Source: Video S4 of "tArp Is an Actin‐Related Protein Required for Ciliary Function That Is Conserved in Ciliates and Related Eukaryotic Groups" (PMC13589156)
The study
The authors study tArp, an actin-related protein of the ciliate Tetrahymena thermophila. They examine in which eukaryotes it occurs, where it is in the cell, and what happens to swimming and ciliary beating when its gene is disrupted.

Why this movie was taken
It is one of five high-speed recordings of somatic cilia, covering wild type (B2086), two tARP knockout strains and two axonemal dynein mutants used for comparison. This one shows the DYH6 KO6 strain, which lacks the α heavy chain of the two-headed inner arm (f/I1) dynein; its tARP gene is not the one disrupted. Single panel, one cell in grey-scale light microscopy, with no fluorescent marker. Cells were cultured at 30 °C in SPP medium. Recording was at 2,000 frames per second (20× objective), so 0.5 ms per frame if every frame was kept; the file has 200 frames. No clock, scale bar or strain label is visible in the frames supplied; the strain is taken from the caption.

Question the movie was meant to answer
How do the cilia of this dynein mutant beat, in rate and in stroke angle, for comparison with the other strains?

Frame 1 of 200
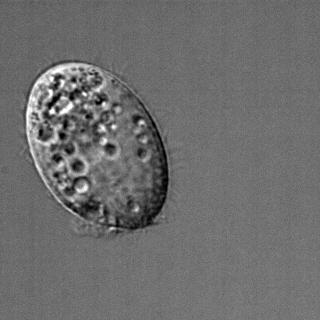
This is a single *Tetrahymena thermophila* cell, a ciliate that swims with rows of somatic cilia and feeds with compound oral cilia near its anterior end. Each cilium is an axoneme of nine microtubule doublets around a central pair. Dynein arms make neighbouring doublets slide, and linkages between the doublets turn that sliding into bending. In other work, outer arms mainly supply power and set beat frequency, while inner arms shape the bend. The f/I1 dynein, missing its α heavy chain here, is one of those inner arms, so the test is whether losing it changes beat rate, stroke angle or both.

The cell is intact and oval, and it still builds cilia: fine, faint filaments project from one flank, with weaker traces elsewhere along the margin. A thicker tangle lies at the lower end, which may include oral cilia. That would make this end anterior, though no mouth is clearly resolved. Rounded vacuoles and granules crowd the opposite end, and some are probably food vacuoles, suggesting that the cell has been feeding. The projecting cilia are caught at a single instant, so this frame cannot distinguish power stroke from recovery stroke, or a beating cilium from a stalled one.

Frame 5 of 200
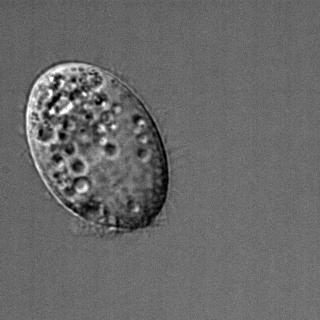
The cilia are motile: on the flank where they were clearest, they lean further over within 2 ms (if every frame was kept) while the cell body stays put. Several neighbouring mid-flank cilia that projected outward now look straighter and angle toward the vacuole-rich end. If the tangled end is anterior, that is the direction of a power stroke. The fringe at the tangled end also rearranges, and faint texture shifts over the clear cytoplasm between fixed vacuoles, probably from cilia beating above or below the focal plane.

So losing the f/I1 α heavy chain does not leave these axonemes paralysed; the remaining dyneins, probably including the outer arms, can still drive bending. *Tetrahymena* cilia typically take tens of milliseconds per beat, so this is only a small part of a cycle, and gives neither rate nor stroke angle. The still body suggests a restrained cell, though 2 ms of free swimming would move it little.

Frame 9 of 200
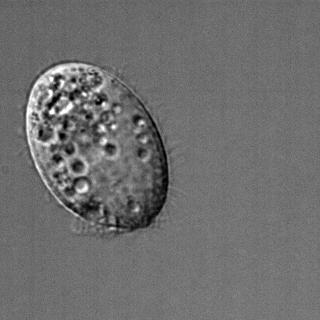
Cilia along the clearest flank keep bending, and they are now at visibly different points of their cycles. Near mid-flank the filaments still lean outward and toward the vacuole-rich end, while closer to the tangled end a group has come into view that projects outward and slants the other way. A staggered arrangement like this is what metachronal coordination would produce: in ciliates, neighbouring cilia beat slightly out of step, partly through hydrodynamic coupling and their basal body attachments. A single snapshot of staggered cilia could also come from poorly coordinated beating, so a wave would have to be seen travelling along the row.

The newly visible group may be starting a stroke or may simply have swung into focus, since *Tetrahymena* cilia recover partly out of the plane of the power stroke. The body outline and vacuoles remain in place over about another 2 ms, so the changes in the fringe come from the cilia themselves. No cilium has yet completed an identifiable cycle, leaving the mutant's rate and stroke angle open.

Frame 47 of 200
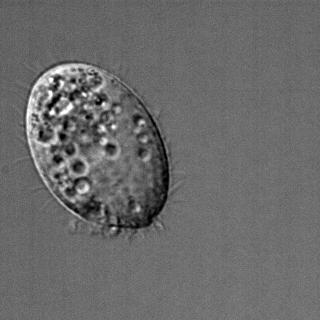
Cilia on both flanks go through power strokes in these 19 ms, at different times. On the clearest flank, the mid-flank cilia that stood out at frame 9 sweep on toward the vacuole-rich end and lie low against the surface by about frame 40. On the opposite flank, where only traces were visible, long cilia rise leaning toward the presumed anterior end, pass upright one after another in the last 5 ms or so, and tip toward the vacuole-rich end. Extended cilia sweeping rearward are the power stroke in side view; in wild-type *Tetrahymena* stiff cilia stroke toward the posterior, then return bent and close to the surface (PMC6208767). The tangle at the other end has opened into separate tufts.

The sweep is gradual: a cilium that can be traced turns by only about 2–5° per millisecond, so the posture alters modestly over the last 4 ms even though strokes are under way. Slow bending could follow from the missing f/I1 chain, but only wild type could show that.

The body has moved by only about 0.2% of its length, although a freely swimming *Tetrahymena* would typically cover several micrometres in this time. The cell is therefore probably restrained, or its cilia produce little net thrust.

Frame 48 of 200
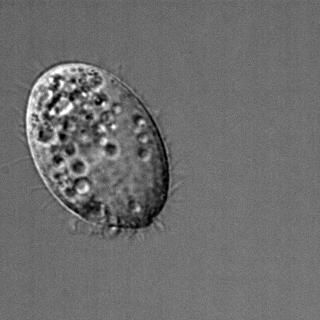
The cilia change little in this single step, about 0.5 ms if every frame was kept. The tufts at the presumed anterior end hold nearly the same positions, with small rearrangements among their filaments. The nearby flank cilia still reach outward and toward the vacuole-rich end, perhaps slightly more curved, while on the opposite flank one long, gently curved cilium is now easier to trace. The straight cilia around the vacuole-rich end look fainter, but they could have moved out of focus or simply lost contrast, so this is not evidence of a stroke.

With beats typically lasting tens of milliseconds, this step would be only one or two percent of a cycle. Even a cilium in its power stroke would probably turn only a few degrees, so near-stillness here does not show a pause or weakened bending. It adds nothing yet on the mutant's beat rate or stroke angle.

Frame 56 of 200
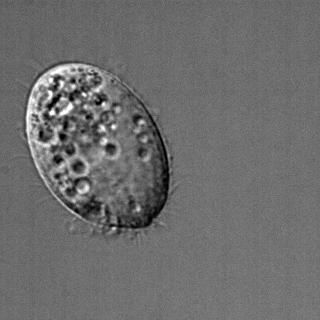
Power strokes continue on the opposite flank over about 4 ms. Cilia that stood upright at frame 48 now lean some 10–15° further toward the vacuole-rich end, and one ahead of them already curves strongly that way. The change is gradual, but it is directional and shared by neighbours, so it is a stroke and not a pause or loss of focus.

On the clearest flank, the pair of outward-leaning cilia becomes harder to trace as it tips toward the surface in the same direction, probably near the end of its stroke. Small dark dots now sit close to the margin at mid-flank, where cilia had already flattened. They may be cilia seen nearly end-on while they return out of the plane of the power stroke, although small particles would look similar. At the presumed anterior end, the curled tufts loosen into straighter, more separate filaments.

The remaining dyneins therefore carry cilia through power strokes without the f/I1 α chain, and neighbouring regions are at different stages of the beat. The body and vacuoles hardly move, and no full cycle has been seen.

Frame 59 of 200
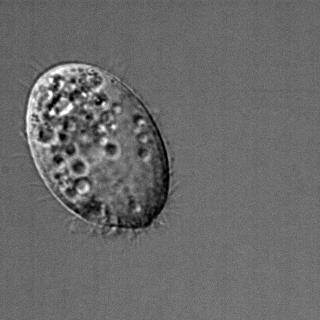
The power strokes on the opposite flank advance a little further over about 1.5 ms. The cilia there lean and curve slightly more toward the vacuole-rich end, by only a few degrees, as expected if each turns by a few degrees per millisecond. At the corner of the presumed anterior end, cilia that had reached outward look slightly shorter and closer to the surface, so they may be bending or tilting out of focus. The tufts beside them keep their general arrangement, and the dark dots remain along the clearest flank.

Fine texture over the clear cytoplasm changes slightly while the vacuoles stay fixed. Cytoplasmic streaming, at micrometres per second, would carry granules only nanometres in this time, so cilia beating over the upper or lower surface are a likelier source, although image noise could contribute. Cilia seen in profile may therefore miss part of the activity.

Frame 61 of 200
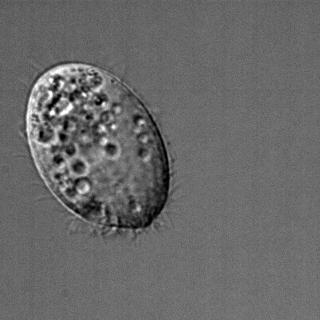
The strokes move on by a small step over about 1 ms, if every frame was kept. On the opposite flank the leaning cilia continue to tip toward the vacuole-rich end. The tufts at the presumed anterior end keep their arrangement, with only slight changes among their tips. Near that corner on the clearest flank, fine cilia still spread like a fan toward the vacuole-rich end and can be traced a little farther outward, though the difference is close to the frame-to-frame variation in contrast.

The dark dots beside mid-flank persist and stand out slightly more from the surface. The apparent shortening of the corner cilia by frame 59 is weak evidence of bending, since some filaments there again look longer. One millisecond is only a few percent of a typical beat, so this step alone adds little about rate or stroke angle in cilia lacking the f/I1 α chain.

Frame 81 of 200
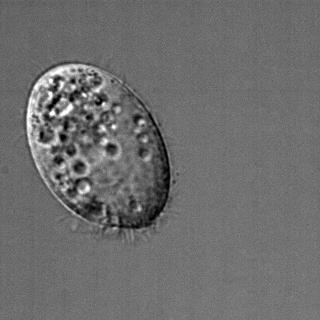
On the clearest flank, cilia come out of recovery and begin a new stroke during these 10 ms. From about frame 65, the dot nearest the vacuole-rich end sits on a cilium that lengthens outward, at first leaning toward the presumed anterior end and nearly upright by frame 81. The dots nearer the anterior end are still compact. This is what cilia would look like if they recover out of the plane of view, are seen nearly end-on, and then swing into it; drifting particles would not turn into filaments.

On the opposite flank the long cilia have faded because they have finished their stroke: they curve ever more toward the vacuole-rich end and lie almost flat on the surface by frame 81. At the presumed anterior end, the curled tufts have given way to several nearly parallel, straighter filaments pointing away from the cell, so neighbours there probably share a similar phase. Fine curved lines over the clear cytoplasm also differ, which fits cilia moving over the upper or lower surface.

The mutant's axonemes therefore complete a rearward stroke and enter a new one with the remaining dyneins. No single cilium has yet been followed through a whole cycle.

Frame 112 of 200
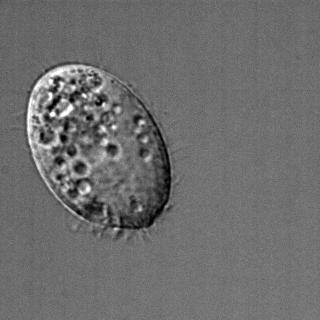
Cilia in the middle of the clearest flank carry out a traceable power stroke in these 15 ms. Two neighbours extend leaning toward the presumed anterior end at about frame 87, stand upright at about frame 103, and lean toward the vacuole-rich end by frame 112. They rise where the dots were, which confirms that those dots were cilia seen nearly end-on. A further dot, closer to the anterior end, begins to unbend only as the pair passes upright. Cilia along this flank therefore start in turn, and the start of the stroke travels toward the presumed anterior end, opposite to the stroke itself, as in a metachronal wave.

On the opposite flank, a cilium toward the vacuole-rich end passes upright at about frame 102, and others reappear nearer the anterior end. At the presumed anterior end, the parallel filaments have splayed into separate tufts. The corner there looks more angular because a bundle of cilia lies against it.

Mid-flank cilia stood in much the same upright posture near frame 5, about 50 ms earlier, so one beat may take about 50 ms, or 20 per second, if these are the same cilia.

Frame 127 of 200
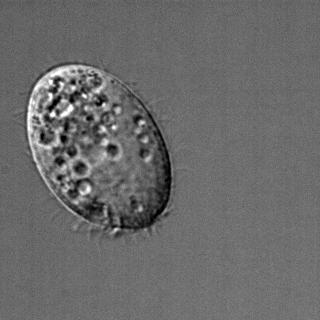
The stroke passes along the clearest flank over about 7.5 ms. The mid-flank pair leans and curves further toward the vacuole-rich end, while its neighbour nearer the presumed anterior end arches away from the surface, straightens and is nearly upright by frame 127. The same sequence has now occurred at successive places along this flank, each nearer the anterior end and later, so the cilia are ordered in phase and a metachronal wave runs against the stroke direction. On the opposite flank, a cilium near the anterior end has also risen from a forward lean to upright.

The corner of the presumed anterior end loses its angular edge and becomes rounder. The bundle of low-lying cilia there has slid toward the pole and lifts from the surface, which explains this better than a change in the cell cortex, since the rest of the outline stays fixed. These cilia are probably in recovery.

A straight-edged structure just inside the presumed anterior end keeps its place while the external cilia move. It may be part of the oral apparatus, which would support that orientation.

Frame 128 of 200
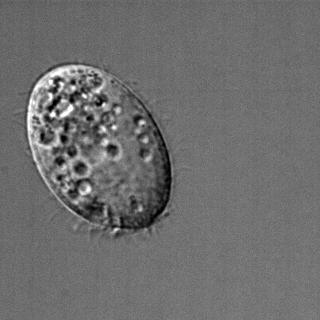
The cilia barely change over this single step of about 0.5 ms, as expected when strokes turn a cilium by only a few degrees per millisecond. The tufts at the presumed anterior end keep their arrangement, with slight shifts among their tips. At the rounded corner, the cilia still angle away from the cell, and a dark spot among them looks a little more compact. It probably belongs to the bundle of low-lying cilia there, but the difference is near the frame-to-frame noise.

The fine texture over the clear cytoplasm also shifts slightly while the vacuoles and the straight-edged structure stay fixed. Cilia on the upper or lower surface could cause this, though noise is not excluded. The cilia caught near upright on both flanks are in mid-stroke, and one frame step is too short to measure their speed.

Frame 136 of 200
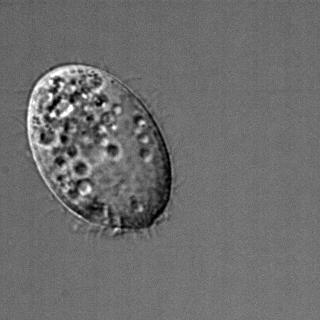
Power strokes proceed on both flanks over about 4 ms. On the clearest flank, the cilium that was nearly upright tips toward the vacuole-rich end, and farther along a long, curved cilium rises near that end. On the opposite flank, the cilium near the presumed anterior end passes upright and begins to lean rearward, while blunt, bent cilia gather low on the surface beside it, as expected of cilia in recovery. Stroke and recovery are therefore seen side by side among neighbours.

At the rounded corner of the presumed anterior end, the compact dark spot disperses and the filaments look more curled and separate, so the bundle that lay against the surface is breaking up as its cilia move on. Just beyond the corner on the clearest flank, short cilia now angle outward. The central tufts mostly keep their arrangement.

The remaining dyneins drive both halves of the beat without the f/I1 α chain, but slowly: each stroke has only advanced by some 10–20° in this time.

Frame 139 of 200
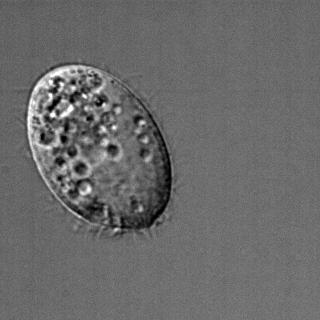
The strokes advance by a few degrees over about 1.5 ms. At the presumed anterior end, the filaments between the central tufts and the rounded corner spread slightly apart, while the corner cilia stay curled close to the cell. Far along the clearest flank, the long cilium near the vacuole-rich end looks a little straighter and more upright, as it would early in a stroke, but it is too faint to measure a bend.

A curved line over the clear cytoplasm breaks up into different fine texture while the vacuoles beside it stay fixed. A cilium moving over the upper or lower surface probably explains this better than movement inside the cell, although noise contributes. Some of this mutant's beating may therefore be missed in profile, and this short interval alone gives no measure of rate or stroke angle.

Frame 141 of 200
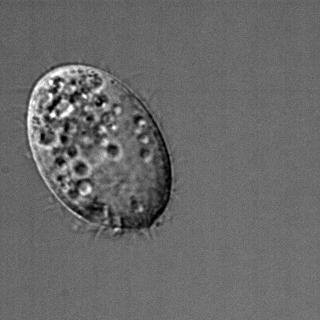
The cilia make only small adjustments over about 1 ms (if every frame was kept), which is all that can be expected of strokes this slow. The tufts at the presumed anterior end keep their places, and the corner cilia remain close to the cell. Far along the clearest flank, the long cilium near the vacuole-rich end fades, while fine filaments nearer mid-flank become a little easier to trace, pointing outward and toward that end, as they would late in a stroke. Faint cilia also show better on the opposite flank, near the presumed anterior end. The differences are close to the frame-to-frame variation in contrast.

Vacuoles and the body outline stay fixed. At a typical beat rate this is only a few percent of a cycle, so the step says nothing new about the f/I1 mutant's rate or stroke angle.

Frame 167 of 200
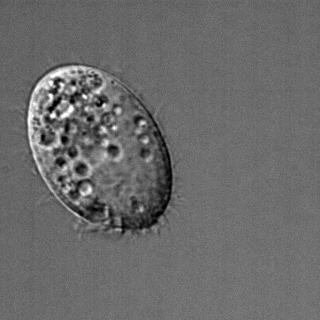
Different parts of the cell pass through different halves of the beat over about 13 ms. On the clearest flank, mid-flank cilia curve strongly toward the vacuole-rich end and settle low on the surface, ending their stroke. Around the rounded corner nearer the presumed anterior end, short cilia that were bunched close to the cell spread into a fan, and longer ones beside them stand out, so these are leaving recovery and entering a stroke after their neighbours toward the rear. This continues the wave of stroke onset toward the anterior end.

On the opposite flank, a bent cilium straightens from the surface in the last 5 ms or so and stands upright by frame 167, in mid-stroke. Beside the oral-like structure, separate filaments that pointed away from the cell now lie partly along the surface, angled toward that flank; these may be oral cilia, which need not follow the body cilia.

The body and vacuoles move very little. The remaining dyneins thus keep driving repeated strokes without the f/I1 α chain.

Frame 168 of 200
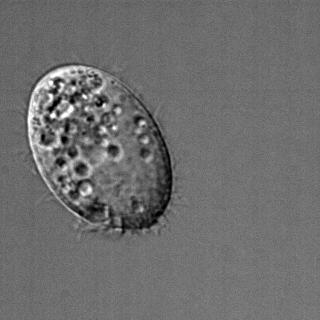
The cilia hold almost the same postures over this single step, about 0.5 ms if every frame was kept, because a stroke at this pace turns a cilium by only a degree or two. At the presumed anterior end, the filaments lying along the surface beside the oral-like structure keep their angle. The fan around the rounded corner shows only slight shifts among its tips, close to the frame-to-frame variation, and the upright cilium on the opposite flank is still in mid-stroke.

The vacuoles and granules look a little crisper but keep their positions and sizes. This is a change in image sharpness, since food vacuoles move and digest over seconds to minutes. A faint oblique line over the clear cytoplasm is slightly easier to trace. It may be a cilium over the upper or lower surface, but the same sharpening could explain it. The step gives no new information on the f/I1 mutant's beat rate or stroke angle.

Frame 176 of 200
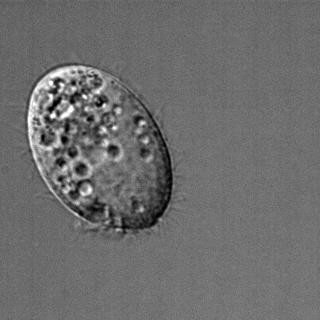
Strokes advance on both flanks over about 4 ms. On the opposite flank, the cilium that stood upright at frame 168 now leans and curves toward the vacuole-rich end, the direction of the power stroke, while another farther back rises leaning toward the presumed anterior end, at the start of its own stroke. Cilia that close together are therefore well apart in phase.

Short cilia that fanned out beneath the rounded corner become less distinct, while on the adjoining part of the clearest flank fine, fairly straight cilia now reach farther outward. These neighbouring groups are probably also in different phases, with some extending as others fold against the surface or tilt out of focus.

The filaments beside the oral-like structure stay close to the surface and become harder to separate. Remaining dyneins are still bending the axonemes without the f/I1 α chain.

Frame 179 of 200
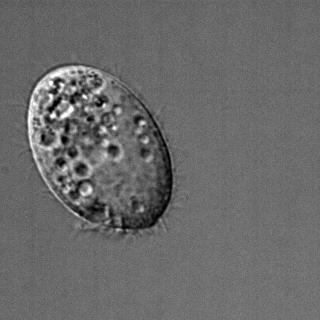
The cilia around the rounded corner of the presumed anterior end keep changing shape, and over about 1.5 ms several come to project more separately and directly away from the cell. They had been short and bunched against the surface. Their progressive extension fits axonemes straightening or swinging back into the focal plane, perhaps late in recovery, although the start of a stroke is also possible. Beyond the corner, the fine cilia that reached outward from the clearest flank at frame 176 now look shorter or fainter, so the two groups again seem to be in different phases, with no wave visible between them.

Beside the oral-like structure, filaments remain low against the surface, while those toward the opposite flank are a little easier to separate. The vacuoles and body outline stay fixed. This adds local bending without the f/I1 α chain, but it covers too little of a beat to give rate or stroke angle.

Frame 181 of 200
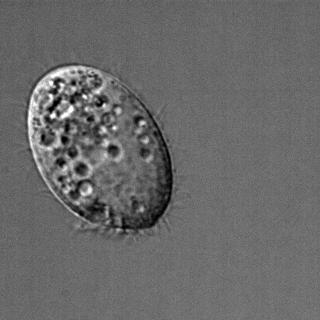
The cilia continue their slow changes over about 1 ms, if every frame was kept, with no recognisable power stroke. Around the rounded corner of the presumed anterior end, cilia keep the separate, outward posture reached by frame 179, so their extension was not momentary flicker. Farther along the clearest flank, toward the vacuole-rich end, a few straight cilia become easier to trace, slanting outward and toward that end. They may be swinging into the focal plane, or bending with the remaining dyneins, but the change is too small to give a swing angle.

On the opposite flank, a faint filament near the presumed anterior end becomes a little clearer, though the change is close to image noise. Filaments beside the oral-like structure remain low against the surface, and the vacuoles do not move. This brief step shows neither a travelling wave nor a complete beat, so it adds nothing on how loss of the f/I1 α chain affects beat rate.

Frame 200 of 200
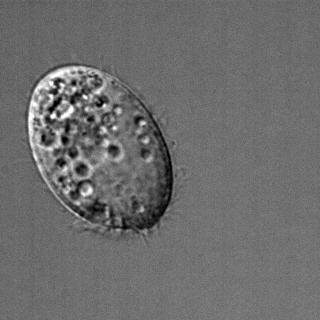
The f/I1 mutant's cilia are still cycling at the end of the recording, about 100 ms in if every frame was kept, so loss of the α heavy chain has not abolished sustained beating. Over about 9.5 ms, cilia on the clearest flank near the presumed anterior end change from projecting almost straight out to curving toward the vacuole-rich end, the power-stroke direction. On the opposite flank, a cilium rises from a forward lean and passes upright. Around the corner, the spread cilia gather into a tuft with a few longer filaments pointing away from the cell, mostly in the last 2 ms.

Dark dots again lie beside mid-flank, where cilia were seen nearly end-on in late recovery at frame 81, about 60 ms ago. The return to the same phase suggests one beat in about 60 ms, or 17 per second, if these are the same cilia. Together with the 50 ms between upright postures there earlier, this points to roughly 15–20 beats per second. Whether the rate or the stroke is reduced requires the wild-type recording.

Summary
This *Tetrahymena* cell beats its cilia with the dyneins that remain after loss of the f/I1 α heavy chain, so that chain is not essential for motility. If every frame was kept, the movie lasts about 100 ms.

Seen from the side, cilia rise leaning toward the presumed anterior end, stand upright, sweep toward the vacuole-rich end and flatten on the surface: a power stroke. Opposite-flank cilia do this at about frames 20–80 and again from about frame 110. Mid-flank cilia on the clearest flank finish one stroke by about frame 40, recover low and partly end-on (the dark dots, frames 56–81), and stroke again at about frames 85–150. On this flank, cilia nearer the anterior end start later (upright at about frames 85, 103 and 130 in turn), so the phase travels against the stroke.

The body shifts by about 2% of its length, mainly toward its presumed anterior end, and turns by about 2.5°.

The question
Stretches of the margin return to similar postures after about 50–75 ms, or roughly 13–20 beats per second. The same analysis of the wild-type recording gives about 28 ms (35 per second), and the outer-arm mutant about 48–64 ms. Elsewhere, bead-tagged cilia of pipette-held wild-type cells beat at 21 ± 9 per second (PMC12517402), so conditions matter.

The power stroke itself is slow: cilia sweep rearward at about a third of the wild-type speed, and a little more slowly than in the outer-arm mutant. Traced cilia turn by 2–5° per millisecond. Most go from 20–45° forward of upright to 5–20° behind it before curving out of view, so the stroke spans at least about 25–65°. This is a lower limit, and I did not obtain a reliable wild-type angle. In other work, DYH6 knockouts had incomplete power and recovery strokes and swam at less than half wild-type speed (PMC6208767). There is only one cell per strain here.

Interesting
Outer arms are usually credited with beat frequency and inner arms with bend shape, yet this inner-arm mutant beats at about half the wild-type rate. The α chain may help to drive sliding or to time the switch between strokes, but this cell could also simply be slow. I am confident of the difference between these two recordings, less so between strains; many cells per strain at one temperature would settle it.

The phase order on the clearest flank shows that cilia can still coordinate without the α chain. The opposite flank looks less regular, perhaps because several rows overlap in profile. I am fairly confident of the first and unsure of the second; views from above, along single rows, would test it.

In the same kind of recording the wild-type cell moves forward by 6–7% of its length in 60 ms, several times faster than this one. Weaker thrust would explain this, but so would a firmer restraint. Tracking beads in the medium around both cells would separate the two.

